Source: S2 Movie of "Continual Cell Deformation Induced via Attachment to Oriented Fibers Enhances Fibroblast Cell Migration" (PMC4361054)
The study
The authors culture adult human dermal fibroblasts (CF29) on flat spun-cast PMMA films or on aligned electrospun PMMA fibers (about 8 µm in diameter). They ask how substrate topography and time in culture affect migration, cell and nuclear shape, focal adhesions and myosin IIA.

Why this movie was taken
It shows cells on the fibers at day 4 of culture; companion movies show fibers at day 1 and flat film at days 1 and 4. Single grayscale panel. The main substrates were fibronectin-coated. In the droplet assay, cell membranes were labelled with DiD dye; the bright signal here is probably that label, but neither the caption nor the frames say so. It is also not stated whether these cells came from an agarose droplet or were plated directly. Methods describe a 10x objective, 37°C stage and one image every 15 min for 60 min (5 images). The file has about 5 distinct pictures, which fits, but no clock or scale bar is visible.

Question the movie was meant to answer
How do fibroblasts move and change shape on the fibers after four days in culture?

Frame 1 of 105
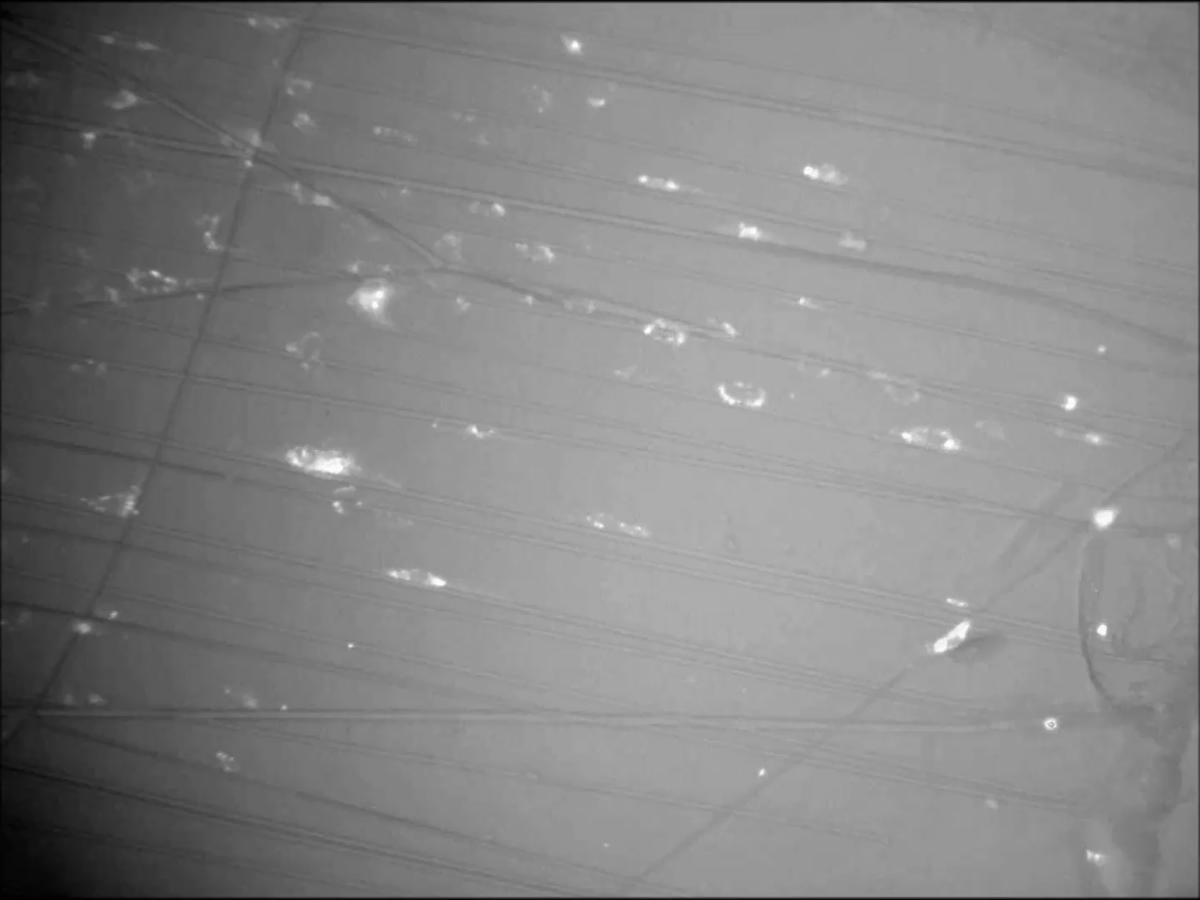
Adult human dermal fibroblasts, four days in culture, are living among aligned PMMA fibers, each about as wide as a cell's narrow axis. A fibroblast normally crawls by extending actin-driven protrusions, anchoring them through integrin focal adhesions (here probably onto fibronectin), and pulling its rear forward with myosin II. On thinner electrospun fibers (about 3 µm), human skin fibroblasts stretch into spindles and move along a single fiber, but spread into triangles or rhombi where fibers cross (PMC12300551). The movie tests how fast and in which direction such cells travel after adapting for days.

The cells are scattered singly, denser on one side of the field, with no continuous sheet. Many labelled bodies are elongated parallel to the nearest fibers, and one lies along an oblique strand instead, which suggests that each cell follows its local fiber. Others, near fiber crossings, are triangular or irregular, perhaps because they hold more than one fiber. The signal, probably DiD, is granular and often rings a dark centre, as expected if labelled membrane has been internalised into vesicles around the nucleus. Thin cell tips may therefore go unseen, and true lengths are probably underestimated. Small round bright spots could be rounded cells or debris. One frame cannot show movement.

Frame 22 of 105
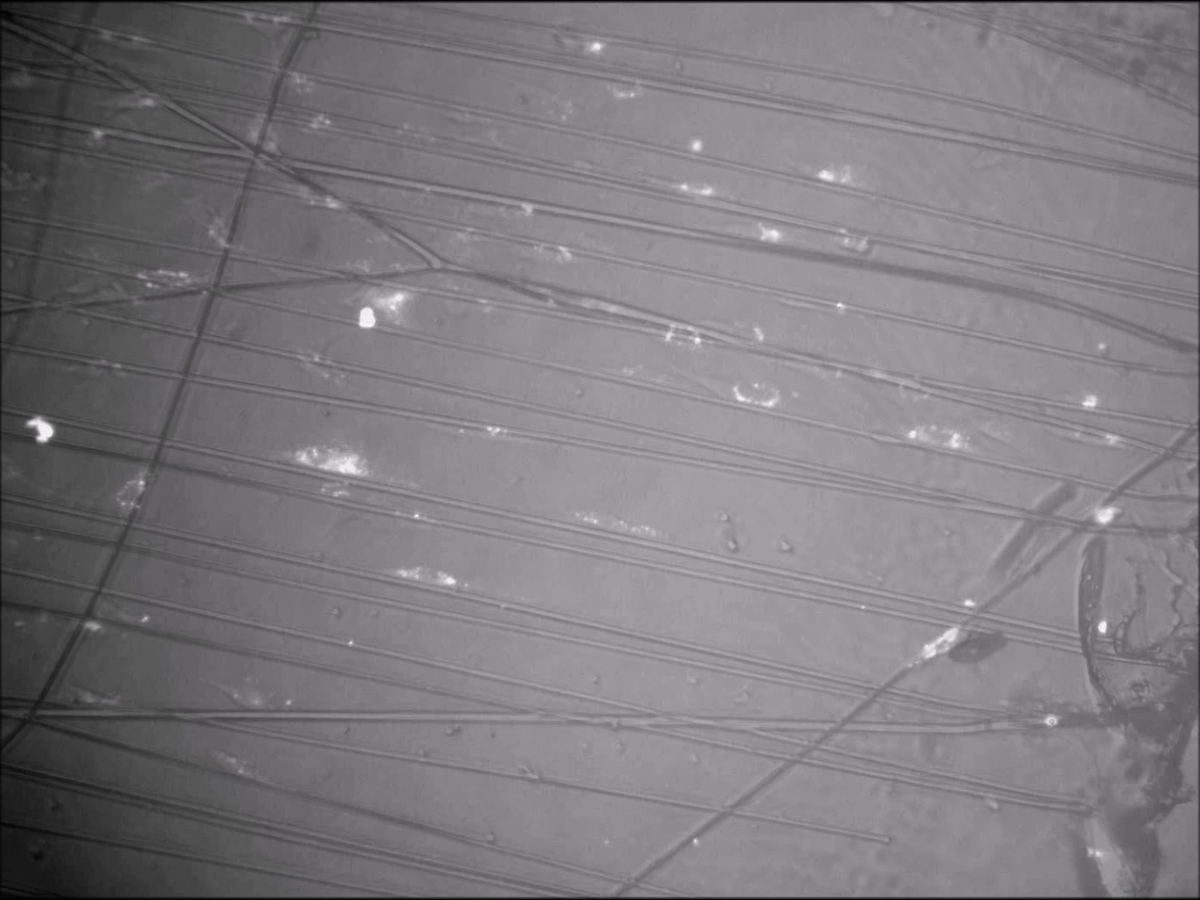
The fibroblasts are migrating along their fibers, and most go the same way: from the crowded side of the field toward the sparser side. Many labelled bodies advance about one to three fiber widths with little sideways drift. Stage drift cannot explain it, because several isolated label spots shift only about a quarter of a fiber width, mostly across the fibers. The fiber picture does not share that small shift, so where label sits on a fiber is known only approximately. If the images are 15 min apart, the cells cover tens of micrometres per hour. The cell on the oblique strand moves about one fiber width the opposite way along its own fiber, supporting local guidance. The shared bias probably reflects outward spreading from a dense source, perhaps by contact inhibition of locomotion.

The triangular cell beside the transverse fiber has drawn in its trailing point, and its label now forms a compact ring beside that fiber, as expected if myosin II contraction pulls the rear up once its adhesions release. A slender cell in the middle of the field instead begins to lengthen along the fibers without travelling.

New compact bright bodies, one beside a diffuse labelled cell, could be rounded or drifting cells, or debris. Sharper focus explains some of the finer granularity.

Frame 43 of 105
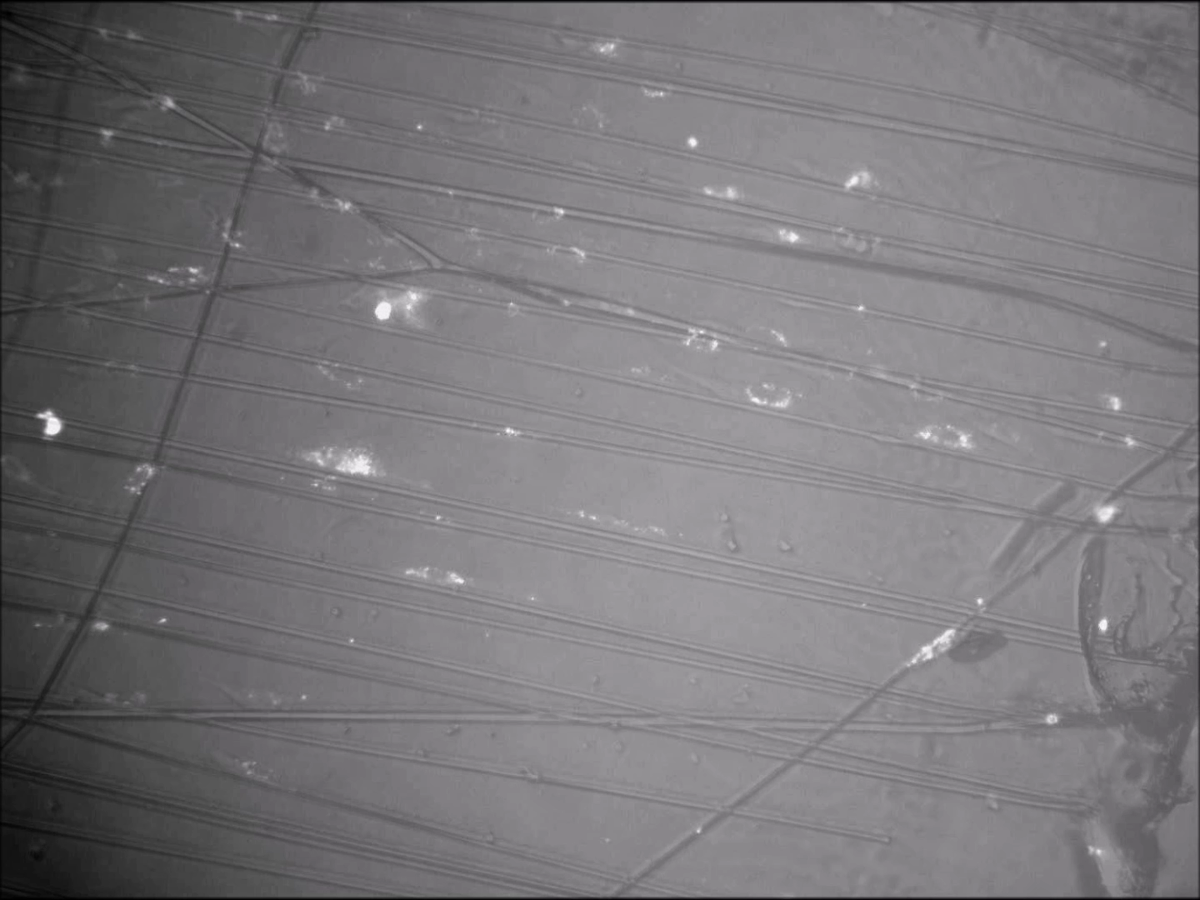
The fibroblasts are persisting in their direction: most advance again toward the sparser side by roughly one to three fiber widths. Such persistence suggests that each cell keeps a stable front-rear polarity, probably with actin protrusion confined to the fiber-facing front and myosin II retracting the rear. The aligned fibers do not impose that direction, however: near the top of the crowded edge, one two-lobed labelled body slips back about one fiber width along its fibers and another edges the same way. Speeds differ too. Cells along the upper fibers move furthest, whereas the long, thin cell near the middle gains length at both ends while its centre stays put, perhaps because opposite ends protrude at once.

The compact cell beside the transverse fiber creeps along that fiber. Higher up, another cell reaches the same fiber and its label now straddles it. The oblique-strand cell stays aligned and extends slightly further along its strand, and a small labelled body travelling along the aligned fibers has reached that strand.

One brilliant compact body keeps pace with the diffuse labelled cell beside it, so it is probably attached to, or carried by, that cell rather than drifting freely. Some small bright spots also advance with the cells and are probably cell-associated label.

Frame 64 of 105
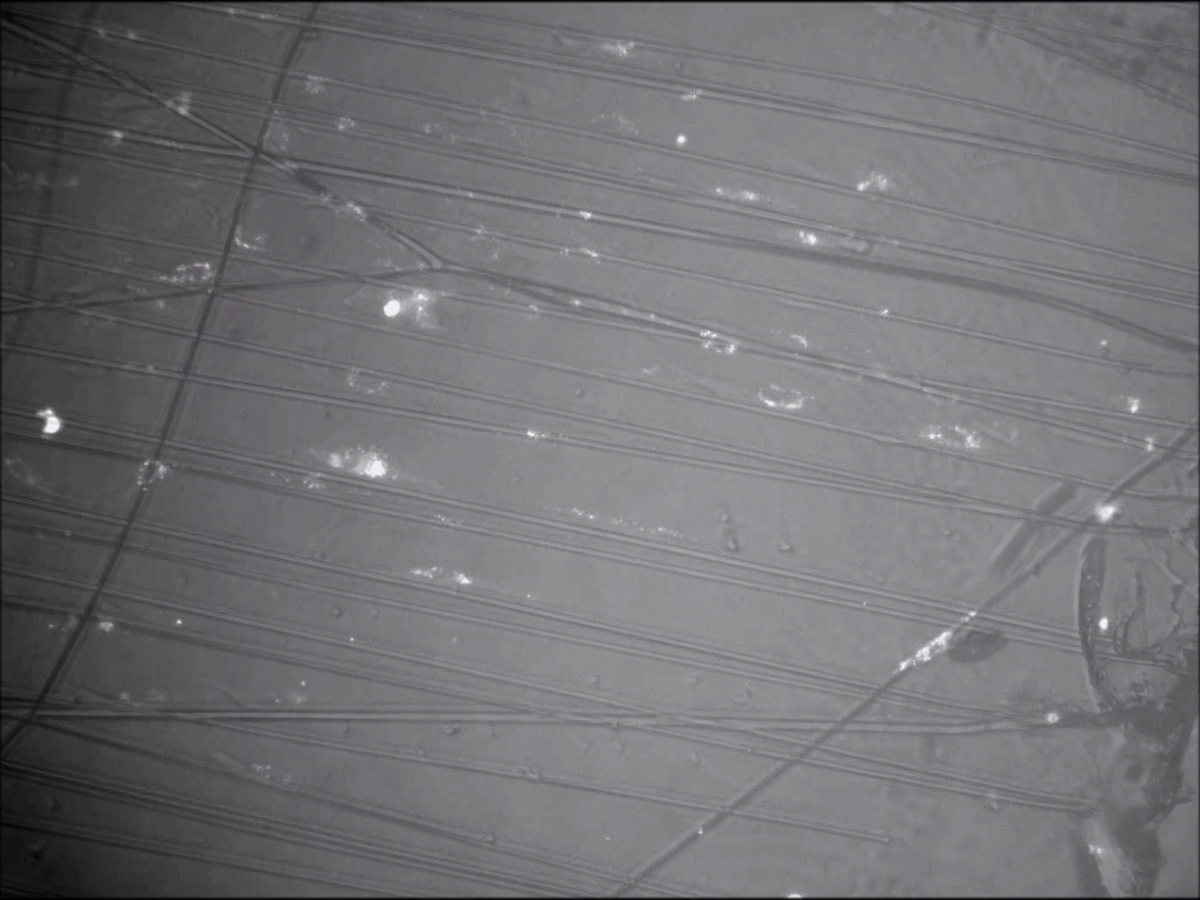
The fibroblasts keep the same polarity for a third interval, most advancing about one to two fiber widths toward the sparser side, while the two bodies at the crowded edge still edge back. Crossings show that cells can either pass or turn. One cell whose label straddled the transverse fiber now lies on its far side. Another, lower down, has stopped creeping along that fiber and moved onto it, its ring of label, probably vesicles around the nucleus, now centred there. Probably the leading edge gains adhesions beyond the fiber, and myosin II contraction then brings the nucleus and rear across.

The small labelled body that had reached the oblique strand, probably a cell, turns there: it leaves the aligned direction, stretches along the strand and heads back behind the oblique-strand cell. Human skin fibroblasts on thinner crossed fibers also steer onto an intersecting fiber, or bridge across (PMC12300551). The oblique-strand cell itself pushes its leading label about one fiber width further along the strand.

A third cell, just short of the transverse fiber, brings its labelled rear forward more than its front, perhaps because the fiber slows it. The long, thin cell extends further at both ends without net travel.

The brilliant body still travels with its neighbour, both now slowing. One isolated round spot moves backward, so it may be loose or belong to an oppositely polarised cell.

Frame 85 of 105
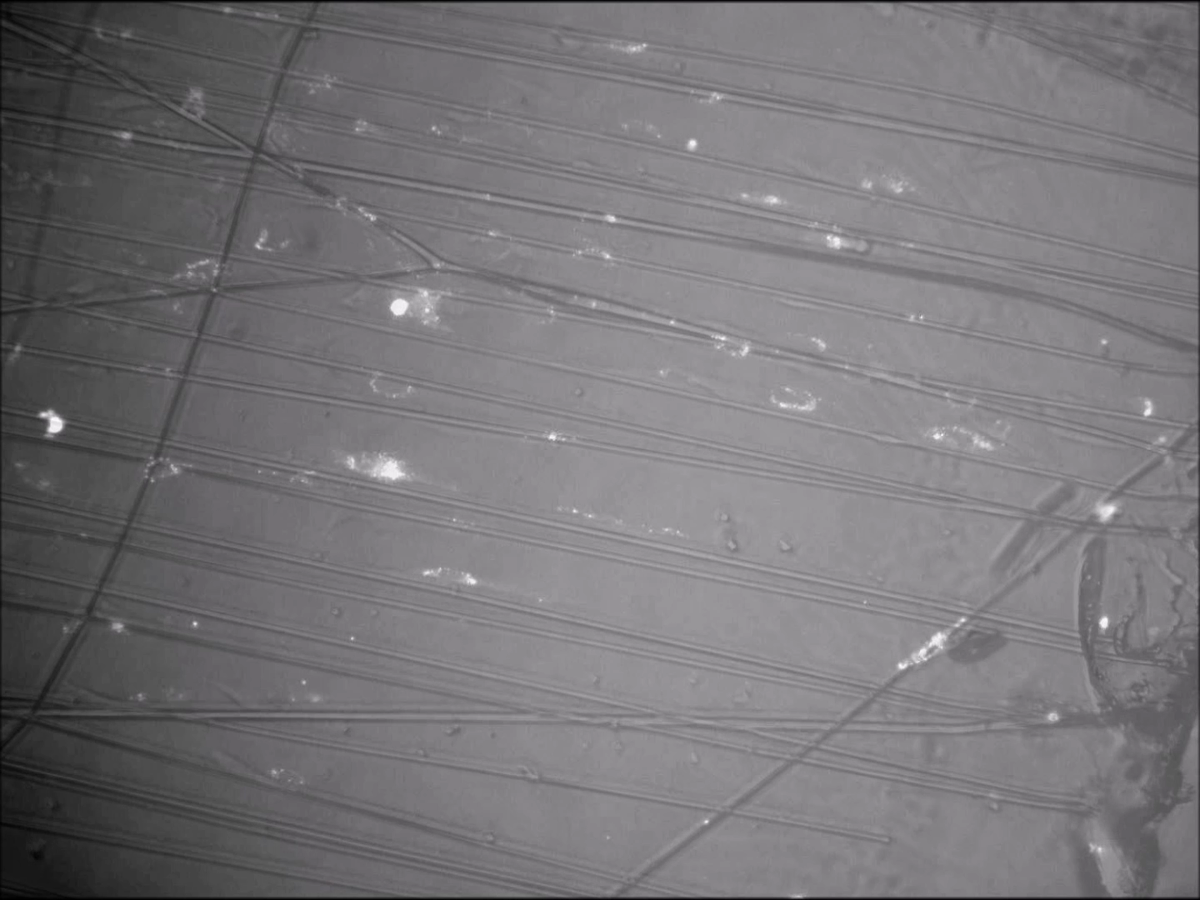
The fibroblasts keep migrating toward the sparser side for a fourth interval, so the front-rear polarity of most cells has outlasted the whole sequence so far. Speeds still differ: several cells along the upper and middle fibers advance about two to three fiber widths, others one or less. The two bodies at the crowded edge continue to edge the other way, so the common direction is a bias rather than a rule. New label enters from the crowded edge, which fits continued outward spreading.

The transverse fiber shows three stages of crossing. The lower cell's ring of label, previously centred on the fiber, now stretches mostly past it along the aligned fibers, with its rear still there. The cell that crossed earlier has moved clear. The third cell has brought its leading label up to the fiber while its bulk remains behind. Probably new adhesions form beyond the obstacle before myosin II contraction pulls the nucleus and rear over.

The long, thin cell stops lengthening: its trailing label stays put or extends slightly back while its forward clump edges on, so it has no clear net direction and may be held at both ends, although redistribution of vesicles could look the same. The oblique-strand cell stays aligned and barely moves, and the small body that turned onto the strand creeps closer behind it. The isolated round spot returns to about where it was two images ago, as a loosely tethered body would.

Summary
Adult dermal fibroblasts migrated along aligned fibers, most of them keeping a stable front-rear polarity. Presumably, actin-driven protrusion and new adhesions formed at the front while myosin II retracted the rear; none of these molecules is visible. If the five images are 15 min apart, frames 1, 22, 43, 64 and 85 represent about 0, 15, 30, 45 and 60 min.

From 0 to 15 min, most labelled cells advanced from the crowded side toward the sparser side, and they kept this direction through all four intervals, while isolated label spots shifted only about half a fiber width, mainly across the fibers. Speeds differed: clearly trackable cells covered about two to ten fiber widths in total, typically about five. Two bodies near the top of the crowded edge edged the other way along aligned fibers. From 15 to 30 min, a compact cell crept along the transverse fiber; it moved onto it by 45 min and mostly past it by 60 min. Another cell, higher up, straddled that fiber by 30 min and was beyond it by 45 min. The oblique-strand cell moved the other way along its own strand, fastest in the first interval. A small labelled body reached that strand by 30 min, then turned onto it and followed. The long, thin cell scarcely travelled, but its label spread to about twice its initial length by 45 min and then held.

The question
On day 4, most fibroblasts move singly, persistently and nearly parallel to the fibers, roughly 40 µm in an hour if the fibers are 8 µm wide. They can cross a transverse fiber or turn onto an oblique one, so alignment is strong guidance rather than strict confinement. Their shapes change during movement: label draws in, stretches or opens into rings, mostly along the migration axis. The movie answers the movement question clearly (frames 22 to 85) and the shape question only partly (best in frames 43 to 85), because granular label does not outline whole cells. The fiber picture also stays fixed while the label drifts slightly, probably because it is a reused still, so cell-fiber contact is known only to about half a fiber width. In the companion movies, labelled bodies travel less on day-1 fibers and on flat film at either day, if magnification and timing match; with one field each this is suggestive only. Focal adhesions and myosin IIA are not tested.

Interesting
Most cells share one direction, although a fiber axis permits two and a few cells use the other. In the day-1 fiber companion, cells move away from a dense labelled mass, so outgrowth from a seeding site is the likely source of the bias here too, though no such mass is in this field. Repulsion on contact is one possible cause; it drives dispersal in other cells (PMC4761371). Seeding fibers uniformly, or removing the crowded region, while tracking cells would test this.

At crossings, one cell moved along the transverse fiber before passing, another passed with little detour, and a small body turned. Human skin fibroblasts on thinner crossed fibers also steer, anchor or bridge at intersections (PMC12300551). Adhesions may compete between fibers until one direction wins traction. I am confident of the paths but not of the mechanism, nor that the small body is a whole cell. Live paxillin and nuclear markers, with and without blebbistatin, could show whether adhesions beyond the fiber come first and whether myosin II pulls the nucleus across. Fibrosarcoma cells still follow aligned fibers when myosin II is inhibited (PMC5662575), so guidance and nuclear transport may separate.

The long, thin cell's label spread in both directions with little net travel, suggesting opposing fronts or poor rear release. Redistributing vesicles, or two overlapping cells, could look similar, so my confidence is moderate to low. A membrane reporter, a nuclear marker and longer imaging would distinguish these.

